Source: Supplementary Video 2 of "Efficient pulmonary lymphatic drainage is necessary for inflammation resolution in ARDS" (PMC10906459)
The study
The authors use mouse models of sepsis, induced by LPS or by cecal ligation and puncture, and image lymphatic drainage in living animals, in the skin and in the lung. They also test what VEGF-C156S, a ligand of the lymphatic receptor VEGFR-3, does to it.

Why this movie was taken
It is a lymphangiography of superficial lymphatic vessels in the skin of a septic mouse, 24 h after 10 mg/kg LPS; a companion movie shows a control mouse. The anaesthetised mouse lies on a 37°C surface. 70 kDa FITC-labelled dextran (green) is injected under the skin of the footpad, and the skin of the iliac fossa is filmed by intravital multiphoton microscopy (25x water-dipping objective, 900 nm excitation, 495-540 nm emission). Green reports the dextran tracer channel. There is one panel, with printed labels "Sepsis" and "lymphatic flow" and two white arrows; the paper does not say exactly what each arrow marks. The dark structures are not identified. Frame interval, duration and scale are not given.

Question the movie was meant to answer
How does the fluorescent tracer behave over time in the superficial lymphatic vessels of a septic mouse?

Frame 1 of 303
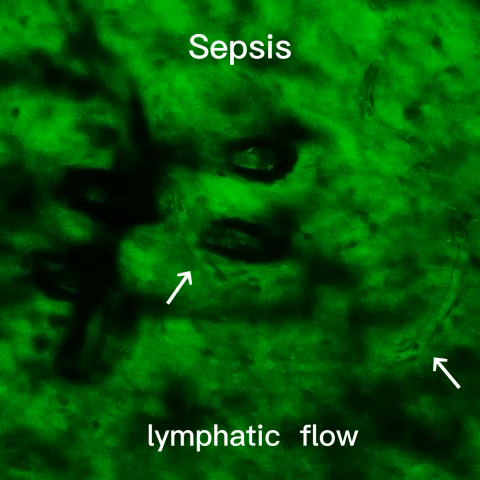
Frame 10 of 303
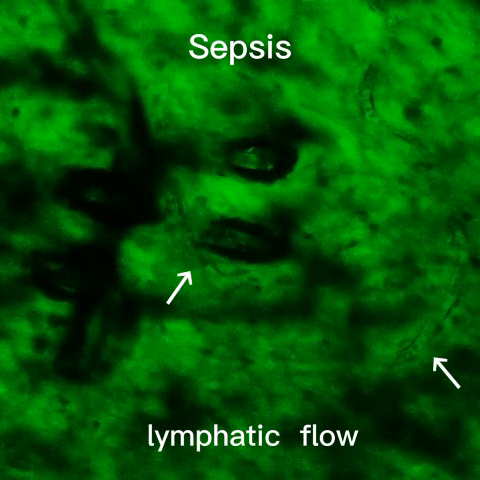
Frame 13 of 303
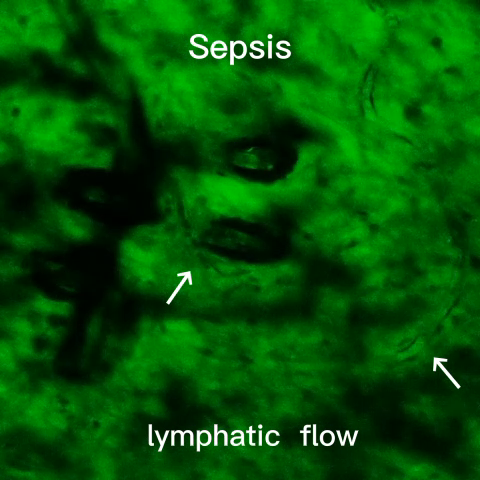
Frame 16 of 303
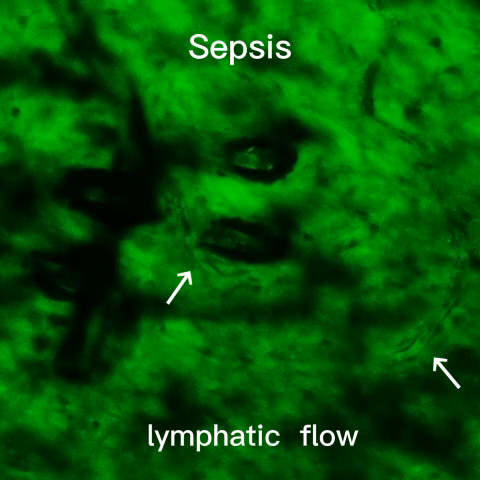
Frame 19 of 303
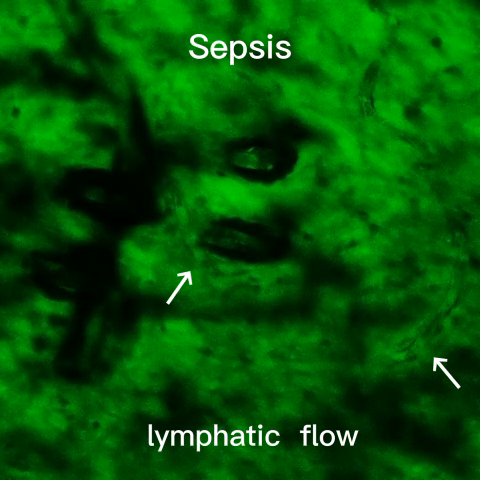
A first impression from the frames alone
The channels marked as lymphatic flow show moving tracer-excluding bodies instead of a bright tracer column. Seen: dark bodies, plugs (frames 16, 58) and beaded trains (268-294) travel in tracks much narrower than the follicles, and no bright, bounded tracer-filled lymphatic appears. Established: red cells exclude dextran and appear as negative contrast, and lymph normally carries few of them. Inference: either these are perifollicular blood capillaries, so the movie reports blood flow, or they are septic lymphatics unusually loaded with red or white cells. Both differ from a simple tracer-drainage reading, and the second would be notable biology.

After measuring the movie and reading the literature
"Obstructed lymph" movie probably shows stalled blood capillary
In one movie labelled as blocked lymph flow in a septic mouse, the moving signal is a very thin channel whose dark, tracer-free bodies shuttle back and forth, which looks more like red cells in a sluggish capillary than lymph drainage, although no marker in the movie proves which vessel it is.

What cannot be tested comes first. The movie has no lymphatic or blood marker, scale bar or frame interval, and there is one film per condition. Vessel type is therefore inferred, and sepsis as the cause is untested.

The dark bodies are real. Only thin tracks, 6-7 pixels wide, fluctuate strongly, in tissue that does not drift. Close-ups show plugs and a beaded train.

Two parts of the first reading need correcting. The vessel is not simply free of tracer: between bodies the lumen is often brighter than its surroundings near both arrows, though not in the upper right. And the arrowed vessels are not independent. When the column at one arrow steps down, the column at the other steps up, in 84 of 100 steps and the same way in only 9. The correlation is -0.75 overall and -0.89 outside the fast early and late events; displaced paths show none. One loop dipping out of focus explains this most simply, but its hidden part was not seen and two vessels sharing a pressure remain possible. The column shuttles: of 84 well-matched steps, 36 went forward, 25 back and 23 stayed. It is sluggish rather than arrested. The upper right stretch changes in every image, suggesting faster flow, but could not be tracked.

Dye-excluding bodies, reversals and a cell-sized lumen fit a blood capillary. The microscope in Methods has a field of about half a millimetre, from my own knowledge, which caps the lumen near 7-8 micrometres, narrow for a dermal lymphatic. The control movie has a similarly thin network that changes rapidly; none of its 5 tracked segments shows slow shuttling.

The strongest contrary evidence is the fluorescent lumen, here and in the control. A footpad dose diluted in blood should be dim. A lymphatic packed with blood cells would explain that and would be new; I give it about one in nine.

The paper scores flow as obstructed when a pulse in a "vessel-like structure" is discontinuous, a criterion capillary plug flow would also meet. Passages and captions read do not mention dark bodies or identify the vessel. Its ICG drainage data are independent, so the drainage claim is not overturned.

Intermittent capillaries in sepsis are known. What remains new is narrow: this one movie probably shows blood, not lymph. A lymphatic reporter with an intravenous second dye would decide it.

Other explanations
1. Septic lymphatic loaded with red or white cells (about 12%). For: tracer route, fluorescent lumen fluid here and in the control, stop-and-go reversal, authors' label. Against: lumen at most about 7-8 um if the scale inference holds; rapid image-to-image change in the upper right and in the control.

2. Lymph clots or fibrin plugs (about 3%). Lymphatic thrombosis is reported in smoke-exposed lung (abstract only). Against: beaded bodies that move and reverse within single steps.

3. Two vessels with a shared pressure source instead of one loop: open. For it: slope -0.79 rather than -1, 9 of 100 same-way steps, unseen join. It leaves blood versus lymph unchanged.

4. Drift, compression or splicing artefact (below 3%): drift at most 0.05 px, no repeated noise, nothing comparable on displaced paths.

5. Stalling from objective pressure, temperature or anaesthesia rather than sepsis: not excluded. This concerns cause, not vessel type.

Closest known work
Nearest opened paper: PMC4634189 (passages). Septic rat muscle after cecal ligation: stopped capillaries 3.6 to 8.7 per mm, beside very fast ones; intermittent capillaries 3.6 to 5.8, not significant. Same: arrested or intermittent red-cell columns near fast flow. Differs: rat muscle, optical absorbance, declared blood.

PMC3224481 (opened, passages): review; stopped and intermittent capillaries in endotoxin and other sepsis models, skin included. Differs: no dextran negative contrast, no lymph claim.

PMC6048163 (opened, passages): multiphoton of mouse ear skin, vessels classed by red-cell velocity, direction, morphology. Differs: intravenous tracer, not sepsis.

PMC10473701 (opened, passages): red-cell flow and obstructed capillaries in mouse paw skin. Differs: macrophage loss and ageing.

PMC6440485 (opened, passages): DCs and T cells inside marked lymphatic capillaries of mouse ear. Differs: labelled leukocytes, not dark trains.

PMC8943143 (abstract only): lymphatic thrombosis in smoke-exposed lung.

Left as new: only that this movie, offered as obstructed lymph, probably shows capillary plug flow, and its measured shuttling. I found no paper re-examining it.

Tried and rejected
Results that went against my reading or limit it:
- Coupling falls from -0.89 (images 20-96) to -0.75 over all 100 steps and -0.68 over the 84 well-matched ones; early images -0.60.
- A simpler edge/minimum tracker gave -0.29, inside its shift null (-0.30 to 0.24), because it jumped between bodies.
- First tracker without mean subtraction locked onto static texture on the left.
- Near-vessel flank control gave r -0.40, probably leaked vessel signal; displaced paths gave |r| at most 0.26.
- Upper-right flow could not be tracked (match 0.33) and did not follow the lower column (r -0.07), so continuity of flow with it is not shown.
- "Stalled" is relative: sustained standstill was not found. Lower-right and left segments are quiet in 7 of 100 steps each, longest run 2; one control segment was quiet in 9 of 114.
- Control lumen fluorescence fits a tracer-filled vessel.

Rejected: drift, spliced repeats.
Not testable: speed in um/s (no frame interval), marker identity, effect of sepsis.

